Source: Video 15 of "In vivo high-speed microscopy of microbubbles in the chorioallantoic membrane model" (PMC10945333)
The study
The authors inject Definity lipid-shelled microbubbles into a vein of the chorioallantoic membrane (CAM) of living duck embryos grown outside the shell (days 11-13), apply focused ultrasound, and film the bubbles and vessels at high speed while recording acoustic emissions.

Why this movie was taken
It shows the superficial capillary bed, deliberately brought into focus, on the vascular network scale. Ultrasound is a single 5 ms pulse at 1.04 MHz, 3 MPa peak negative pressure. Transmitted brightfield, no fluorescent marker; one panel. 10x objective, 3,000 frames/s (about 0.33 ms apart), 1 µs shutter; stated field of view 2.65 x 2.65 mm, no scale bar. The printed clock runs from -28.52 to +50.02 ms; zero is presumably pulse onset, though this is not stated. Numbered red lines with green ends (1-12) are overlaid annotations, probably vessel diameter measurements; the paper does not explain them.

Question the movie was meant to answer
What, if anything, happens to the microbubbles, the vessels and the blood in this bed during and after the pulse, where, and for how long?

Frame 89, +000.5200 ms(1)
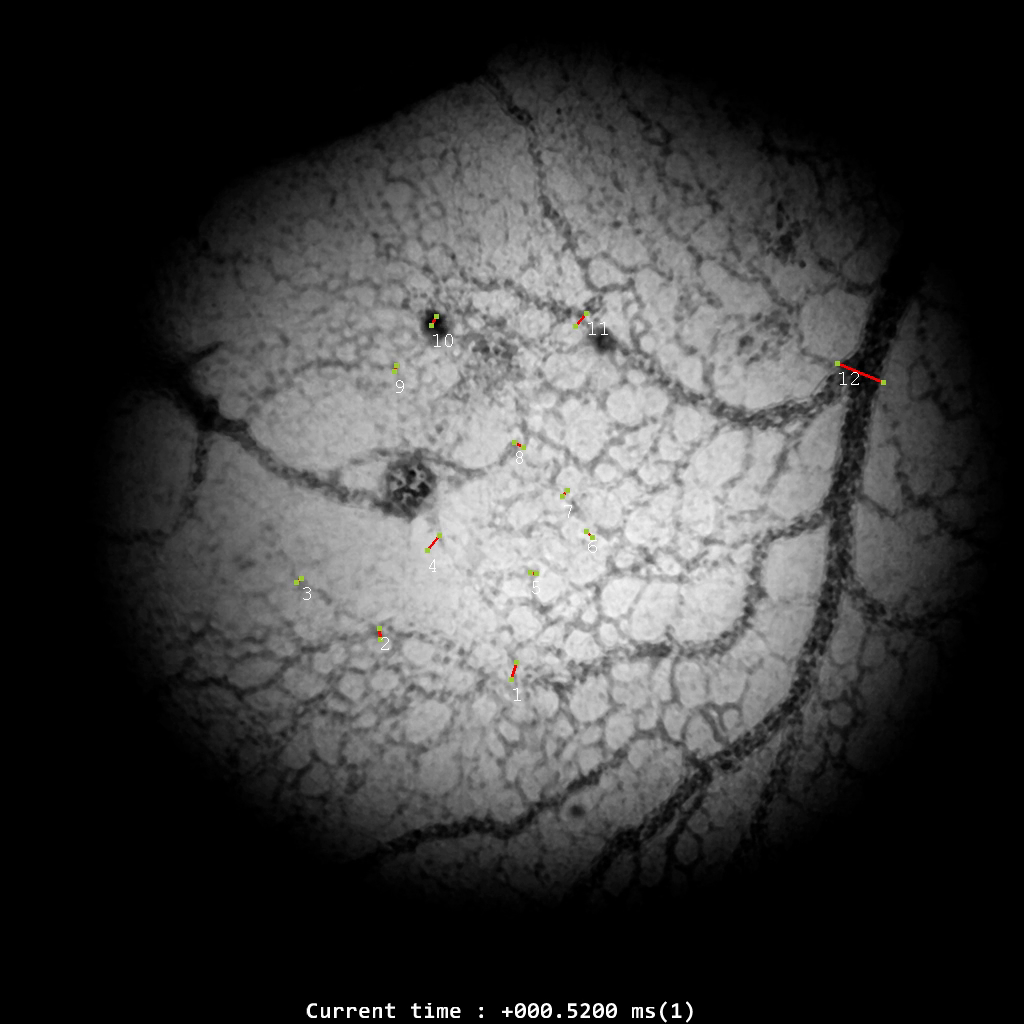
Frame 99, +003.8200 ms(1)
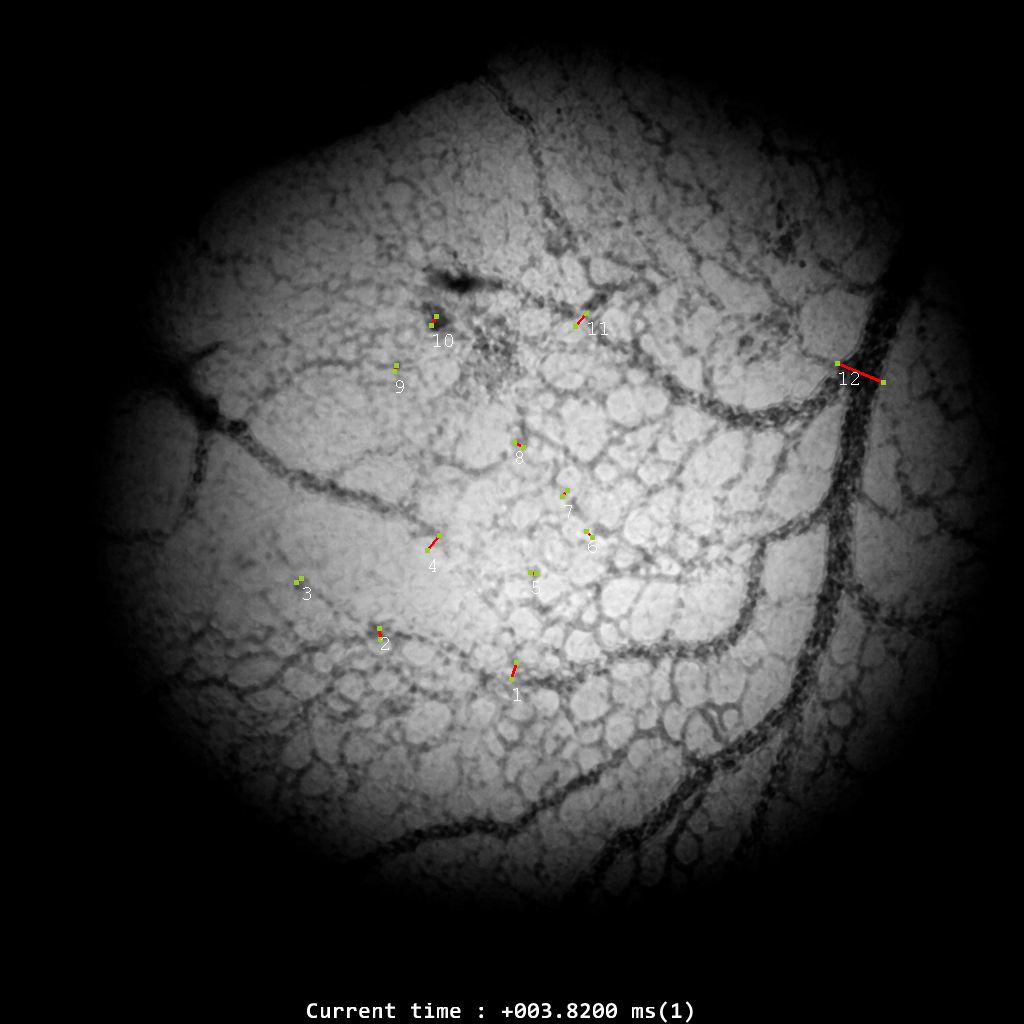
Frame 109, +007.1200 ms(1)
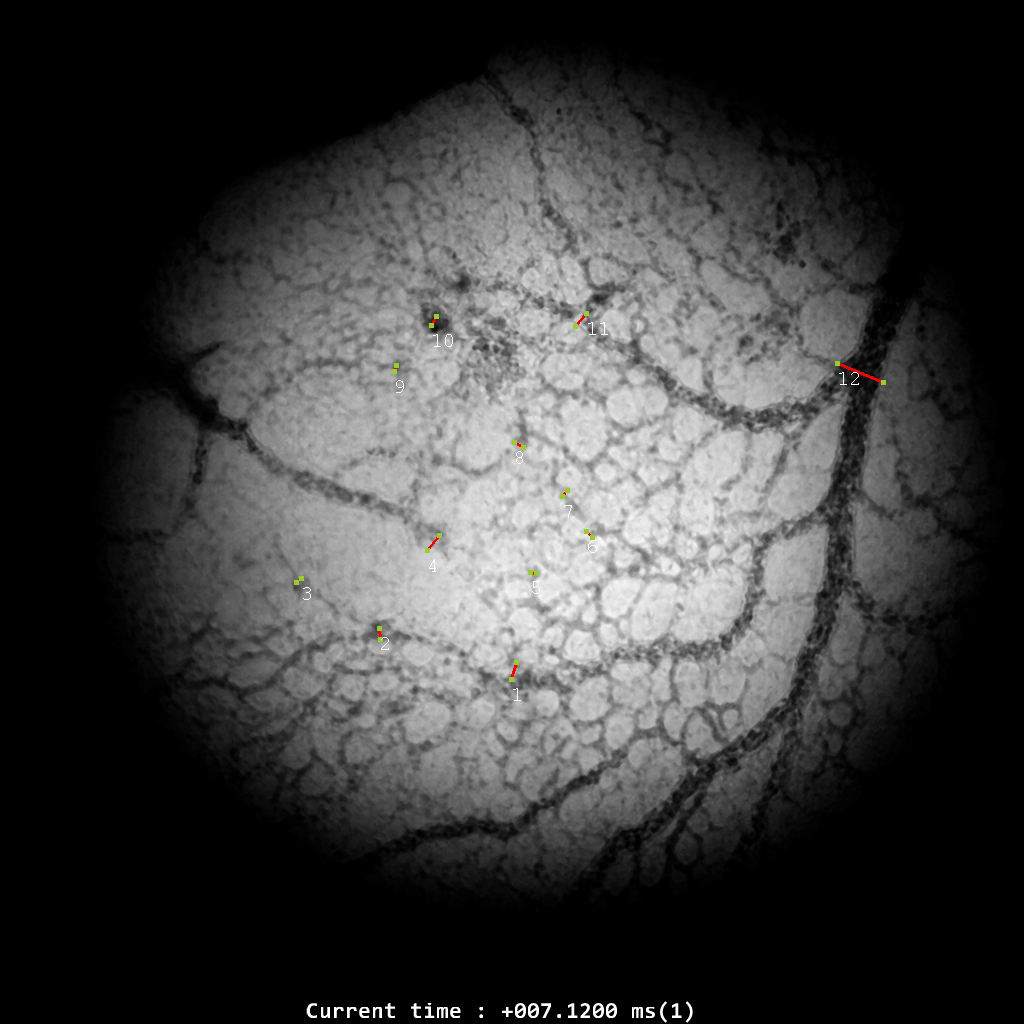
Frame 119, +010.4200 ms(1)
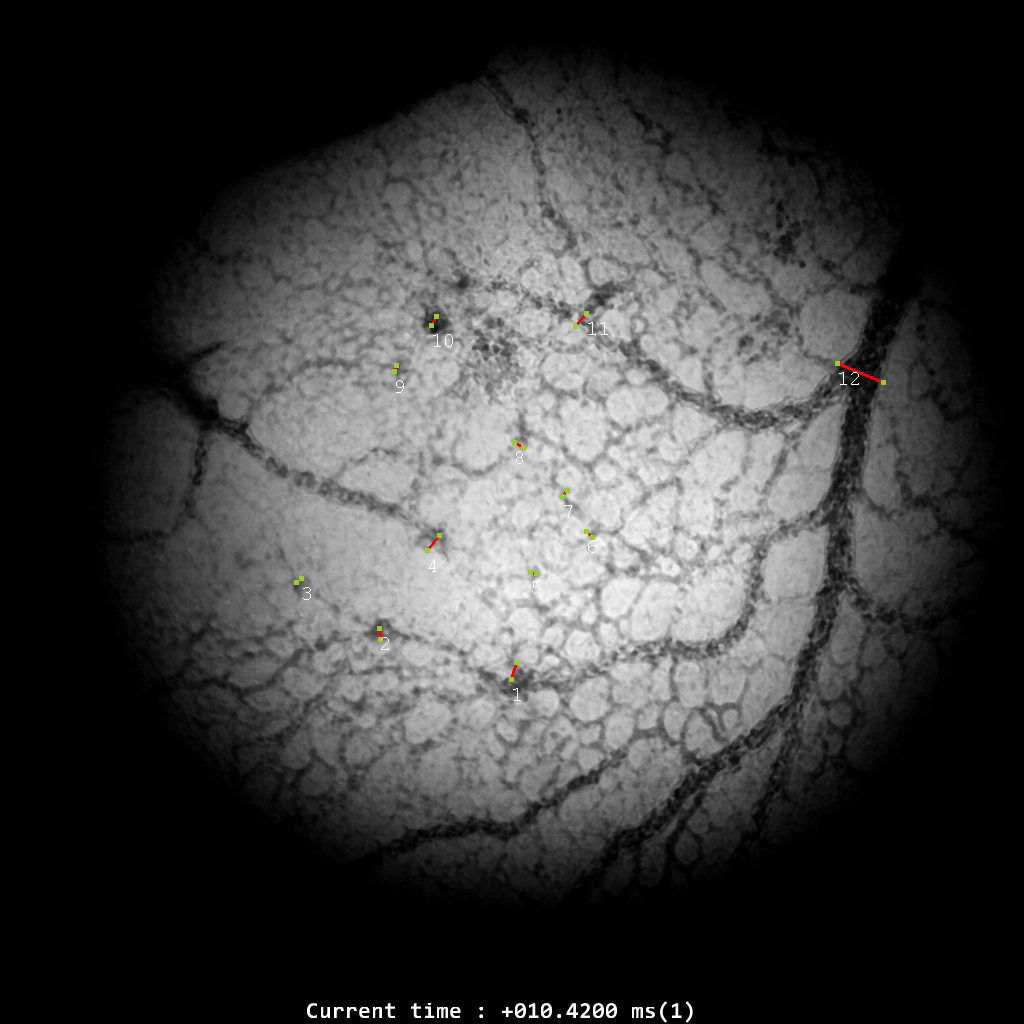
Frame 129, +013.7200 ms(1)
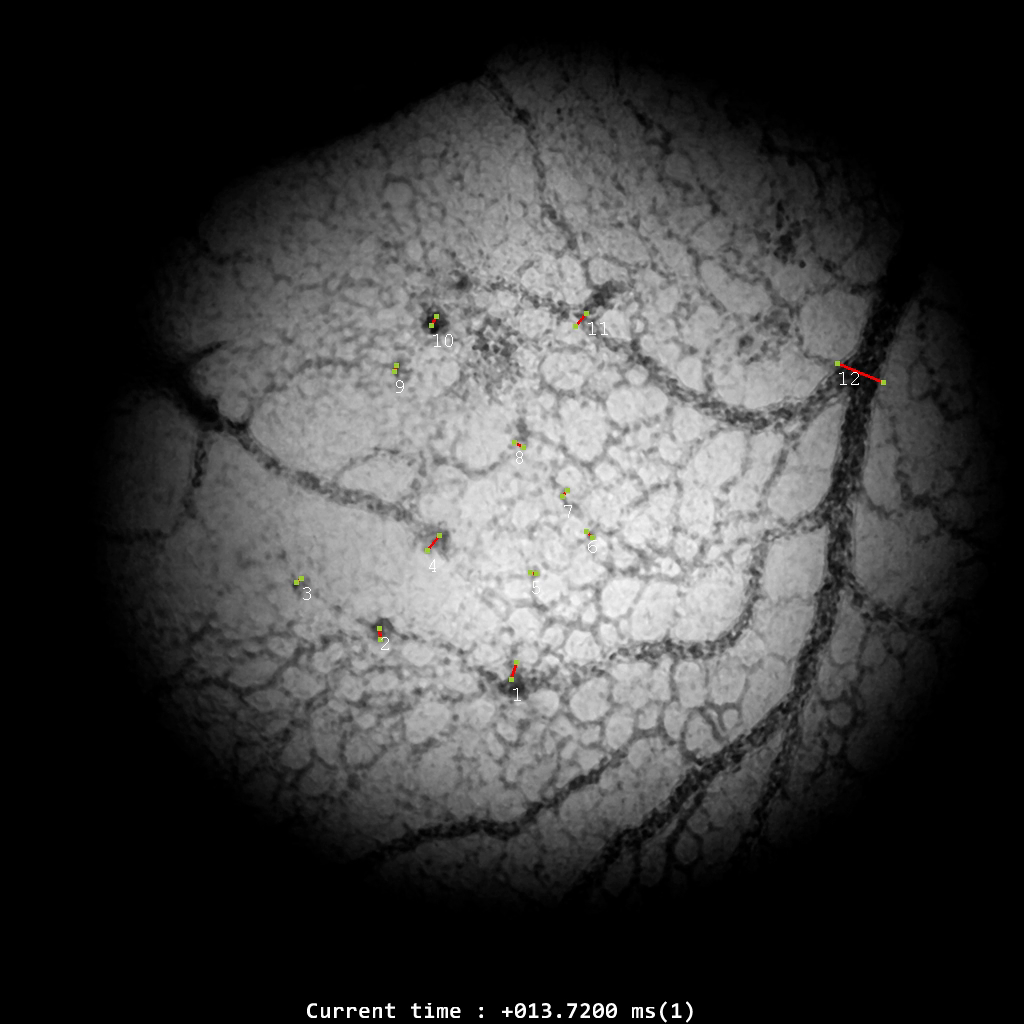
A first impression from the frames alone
The largest gas cluster lay over the arteriole, which did not leak there; blood pooled only at the tip where the gas first appeared. At +0.52 ms the composite cluster (about 0.16 mm, notes) overlaps the arteriole upstream of marker 4. Afterwards that stretch carries a red-cell column and grows no mass through +50 ms, while the pool forms at marker 4. Cluster size and overlap therefore do not predict where the wall fails. Inference: gas still inside the lumen, or leaving it, tears the wall, whereas escaped gas travelling past a vessel from outside spares it. The marker 1 cloud, which crossed a lower branch without leaving a mass, points the same way. The depth of the cluster relative to the vessel is unknown, so it may only overlap in projection.

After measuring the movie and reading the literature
Blood escaped where gas left, not beneath it
After one ultrasound pulse, the largest gas cluster overlapped part of a small vessel for about a millisecond without visible bleeding there, while blood pooled at the torn vessel end where the gas first appeared, which fits the paper's own rule that red cells leave by the hole the bubble made.

Two tests the claim needs cannot be run on this film: depth, to show that gas and vessel touched, and a plasma dye, to show the wall was intact.

What is seen at marker 4 is one event. The arteriole carried a slow red-cell column toward its tip, about 1.5 mm/s. Gas appeared at that tip in frame 85, 16 um from where the pool later formed, swelled to about 0.16 mm and moved up and left. In frames 86-89 it overlapped at most 72 um of the vessel centreline. The clock misleads: gas is visible for 15 frames, so +0.52 ms is about 1.3-1.7 ms into the pulse. The emptied tip then received red cells at 17-27 mm/s and a pool grew there (-0.62), while the overlapped stretch stayed at baseline with no detectable loss of flow. The observation is confirmed.

The interpretation is partly supported. Red cells leaving by the bubble's exit is well supported; S4 shows it closely. In S6 the one large cluster also left a torn end and overlay a second vessel that did not darken, making 2 of 2 large clusters across two network movies. Away from leaks, 0 of 21 vessel segments crossed by 7 cloud tracks darkened, while 11 of 11 known leaks were detected. That count excludes crossings near leaks, so it is not independent proof.

Several results go the other way. Clouds from elsewhere reached markers 10 and 11, and both lesions darkened then and were still dark or growing after the pulse, though each had a small change in frame 85. Late darkening was commoner in crossed vessel pixels (2.1% against 0.13%), and small residues remain. First appearance locates wounds only roughly: gas is up to 127 um from the nearest leak, and three leaks had no nearby gas in frame 85. In S6 one leak had no gas seen and another lay about 67 px from its nearest blob. So a rule that escaped gas spares vessels is not established, and drainage by the open tip could hide smaller injury.

The main point is in print: red cells leave "at the same discrete location", with leakage in 335 of 348 extravasations and 0 of 58 without; Fig S12B marks activation, travel and leakage for this vessel; Fig 5 shows the flow surge. A 2025 brain-slice study shows bubbles puncturing walls and travelling onward. What is left is a small negative about crossed vessels.

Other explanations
1. Projection only: the cluster passed above or below the arteriole. For: single view, overlap <=72 um for about 1.3 ms. Against: nothing in the pixels; depth was not measured. About 50%, compatible with the best explanation.
2. Drainage masks upstream injury: the open tip lowers pressure, so a small upstream hole need not bleed within 50 ms, and plasma leak is invisible. For: 15-fold faster flow to the tip. Against: no side darkening and no flow loss. About 30%.
3. Arriving gas can enlarge lesions. For: at marker 11 the dark area is 33-93 px in frames 85-88, 486-1073 px in frames 91-93 as the cloud arrives, and regrows from 351 px (frame 100) to 981 px (frame 239); marker 10 goes from -0.21 to -0.72 when a cloud arrives at frame 88 and is -0.73 at frame 239. Against: both sites had a local change in frame 85, and gas itself is dark. About 30%.
4. Leak size is set by the feeding vessel and flow. For: the two largest pools are on branches 1 and 4. Not tested; about 50% as a contributor.

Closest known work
PMC10945333 (opened, source) is the nearest: same leak at the bubble exit, later travel outside, and flow surge toward the leak; what is left is the small negative that vessels under the later track did not visibly bleed.
PMC11798480 (opened, passages; brain-slice microvessels, 2025): bubbles pass through vessel walls with dye escape and travel tens of um; driven along the sound direction in 5-10 um vessels; the passages read do not examine crossed vessels.
PMC7605868 (not opened, search listing only): a microbubble pushing a hydrogel channel wall; no blood.

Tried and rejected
Drift and flicker: excluded or normalised. Marker 11 as a clean counterexample: rejected, because a bud was there in frame 85 (-0.24, baseline SD 0.006). Residue at (460,284) as a growing leak: rejected, because it fades. A hidden leak along the arteriole: none found, while the same darkening measure detects 11 of 11 known leaks. The 0-of-21 count as independent proof: rejected, because leak sites were excluded from it. 'Blood pooled only where gas first appeared' as a general rule: rejected as too strong.

